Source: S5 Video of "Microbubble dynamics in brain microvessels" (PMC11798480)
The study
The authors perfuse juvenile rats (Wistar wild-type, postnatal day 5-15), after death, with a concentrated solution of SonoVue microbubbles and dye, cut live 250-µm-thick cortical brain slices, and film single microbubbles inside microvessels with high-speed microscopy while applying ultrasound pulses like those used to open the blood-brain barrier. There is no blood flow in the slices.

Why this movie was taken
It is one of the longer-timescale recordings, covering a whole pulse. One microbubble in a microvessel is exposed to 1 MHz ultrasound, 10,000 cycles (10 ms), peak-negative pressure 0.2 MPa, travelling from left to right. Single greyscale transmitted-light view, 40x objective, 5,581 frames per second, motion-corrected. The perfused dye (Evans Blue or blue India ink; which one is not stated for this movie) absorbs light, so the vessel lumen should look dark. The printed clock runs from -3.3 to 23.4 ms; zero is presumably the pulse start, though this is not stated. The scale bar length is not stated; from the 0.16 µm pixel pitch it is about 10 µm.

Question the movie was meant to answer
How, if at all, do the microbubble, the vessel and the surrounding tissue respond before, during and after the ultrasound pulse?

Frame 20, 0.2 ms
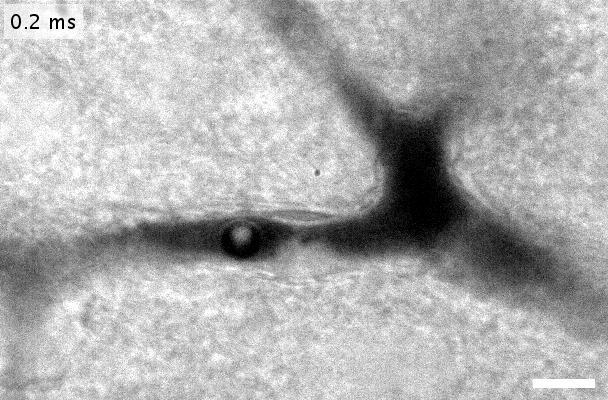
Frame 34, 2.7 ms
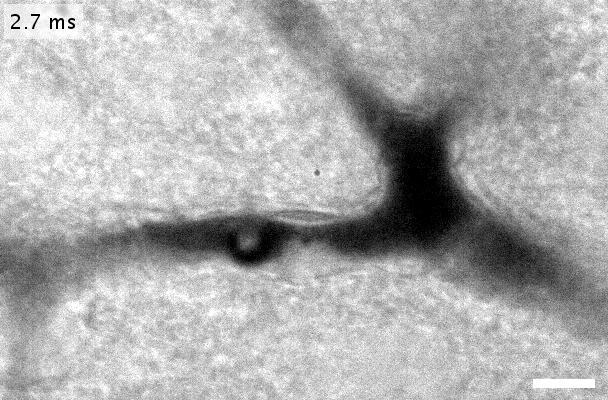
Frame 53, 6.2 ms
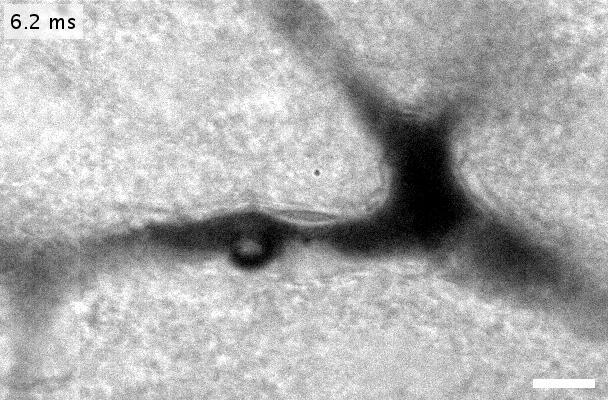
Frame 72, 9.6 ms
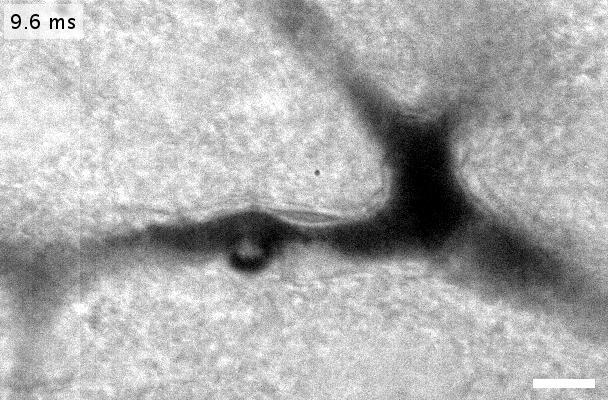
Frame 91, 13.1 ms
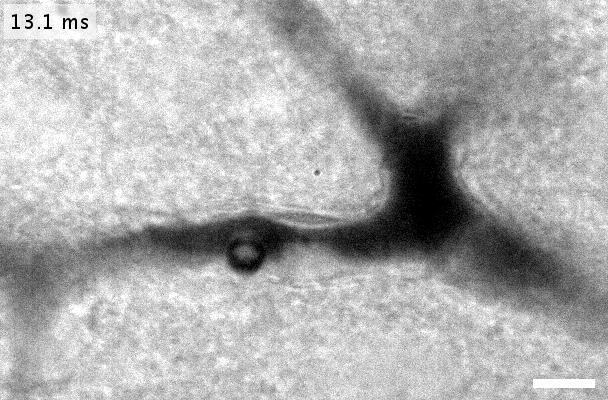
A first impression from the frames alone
The wall the bubble moves away from bulges outward, and it does so late. The frames show the bubble pressing into one wall while the other wall rises into a local, dye-filled tent. A vessel simply dragged by the bubble should draw that wall inward. The tent also lags: outline blur and bubble displacement begin at about 0.4 ms, but the lift is only about 0.3 µm at 2.7 ms and reaches about 1.4 µm when the sound stops, while the flanking wall barely moves. One inference is a paired action: an oscillating bubble may drive a mean jet away from the wall it presses, pushing the opposite wall out while the reaction seats the bubble deeper. Alternatives are a rise in mean pressure, or the vessel cross-section becoming oval, wider in this plane and flatter in depth.

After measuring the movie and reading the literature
Wall behind a pushed bubble bulges outward
In one of three vessels where the wall behind the bubble could be followed, ultrasound pressed a bubble into one side of a tiny brain vessel while the other side also bulged outward by about a micrometre, a movement the source paper already maps in its Figure 4.

A single bubble sits in a narrow, dye-filled brain vessel and nearly fills its width. During a 10 ms pulse it moves toward the lower wall. Does the upper wall, which it leaves behind, really bulge outward, and late?

Yes, in this vessel. Slice drift is present but runs opposite to the lift. With drift removed, the upper wall rises 1.15 µm by 10 ms (pre-pulse scatter 0.035 µm) while wall 15 µm away stays put. Tissue outside moves outward by 0.79 µm nearest the wall and less with depth, and flanks stay still. On the other side, the bubble edge advances 1.62 µm and tissue below moves outward by 0.2-0.3 µm in the reliably tracked regions.

The motion starts with the sound, at about 0.3-0.5 ms on both sides. Its rise is late: half the final value comes at 4.1-4.2 ms above and 1.7-2.6 ms below. I first judged the two sides alike; that rested on a poorly tracked region. After sound-off there is quick unloading, slower relaxation (about 2.2 ms) and 0.26 µm left.

It does not repeat. Of two other movies that could be tested, S8 shows both walls moving toward the bubble, about 12.5 and 5 pixels. S6, before the bubble escapes, shows the wall behind moving toward the bubble by 1-3 pixels and the wall ahead moving away, as simple dragging would give. My tracking of S1 was inconclusive, although the published streak shows distension.

The likeliest account, about even odds, is a confined oscillating bubble distending both walls, soft tissue creeping under the repeated load, and a net force pushing the bubble to one side. The cause is untested. The lag and the 4 µm gap between late bubble and upper wall count against simple distension, and would also fit a jet. Yet no flow is visible there, and in S8, where streaming is seen, walls move in. An oval cross-section lacks support, since lumen beside the bulge does not lighten, but depth at the bubble is unseen. A vessel-wide pressure rise fails on the still flanks.

The source paper already plots the main result: Figure 4 top is this movie, with outward displacement on both sides. Its text does not mention the opposite wall, lag or incomplete recovery. A gel study by opened text reports creep and rebound of the pressed wall; a chick-membrane study reports local expansions exceeding invaginations. What is left is a timing detail from one vessel, contradicted in direction by two others.

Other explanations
1. Steady jet/streaming away from the pressed wall (about 15%). For: the lagging rise and the fluid gap; streaming exists in S8. Against: no visible flow in the S5 gap; onset on both sides within about 0.5 ms; in S8, where streaming is visible, walls are drawn in. Untested: no tracers.
2. Cross-section becoming oval (about 15%). For: nothing direct. Against, weakly: lumen beside the tent does not lighten (31.1 to 29.1 right, 50.6 to 49.6 left; SD about 1). Depth at the bubble is untestable.
3. Rise in lumen pressure (about 10%). Against: wall 15 µm away and flanking tissue stay still; only a very local pressure would work.
4. Slice drift or focus (under 3%). Drift is opposite to the lift vertically; flank controls are near zero.
5. Blurred bubble mistaken for wall (under 3%). Tissue texture outside the vessel moves, and the tent persists with the bubble at rest.
6. Active vessel response (under 2%). Onset under 0.5 ms and instant unloading look mechanical (inference).

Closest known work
Nearest: PMC11798480 (opened), the same movie with the two-sided outward map. Left over: lagging rise above, partial recovery, and inward motion in S6 and S8 for contrast.
PMC7605868 (opened): single bubbles under 10 ms, 1 MHz pulses indent a gel channel wall; fast then slow indentation over milliseconds, recovery over 1-2 ms, small final offset. Differs: channels 25-100 µm, and no opposite-wall bulge in the passages read.
PMC10945333 (passages opened): chick membrane vessels in vivo; mostly local asymmetric deformations, expansion exceeding constriction, larger in smaller vessels. Differs: 1 MPa and above, vessels 20 µm and wider in the quoted data, and no pressed-wall/opposite-wall pair in the passages read.

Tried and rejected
My first reading that both sides rise together was wrong: it used the poorly tracked nearest lower region, and better regions show the upper side lagging. A rule that confinement decides outward or inward was dropped after S6. S8 was redone with a wide search and no limit hits, replacing saturated tracks. S6 is usable only before the bubble escapes; background regions there disagree by up to 0.7 px and right-side correlations fall to 0.66. S1 tracking was inconclusive. Dye-column sums were confounded by the bubble leaving the dye. Edges just above the bubble are distorted by its halo before about 2 ms. First tracker failed. Searches gave no closer open paper.

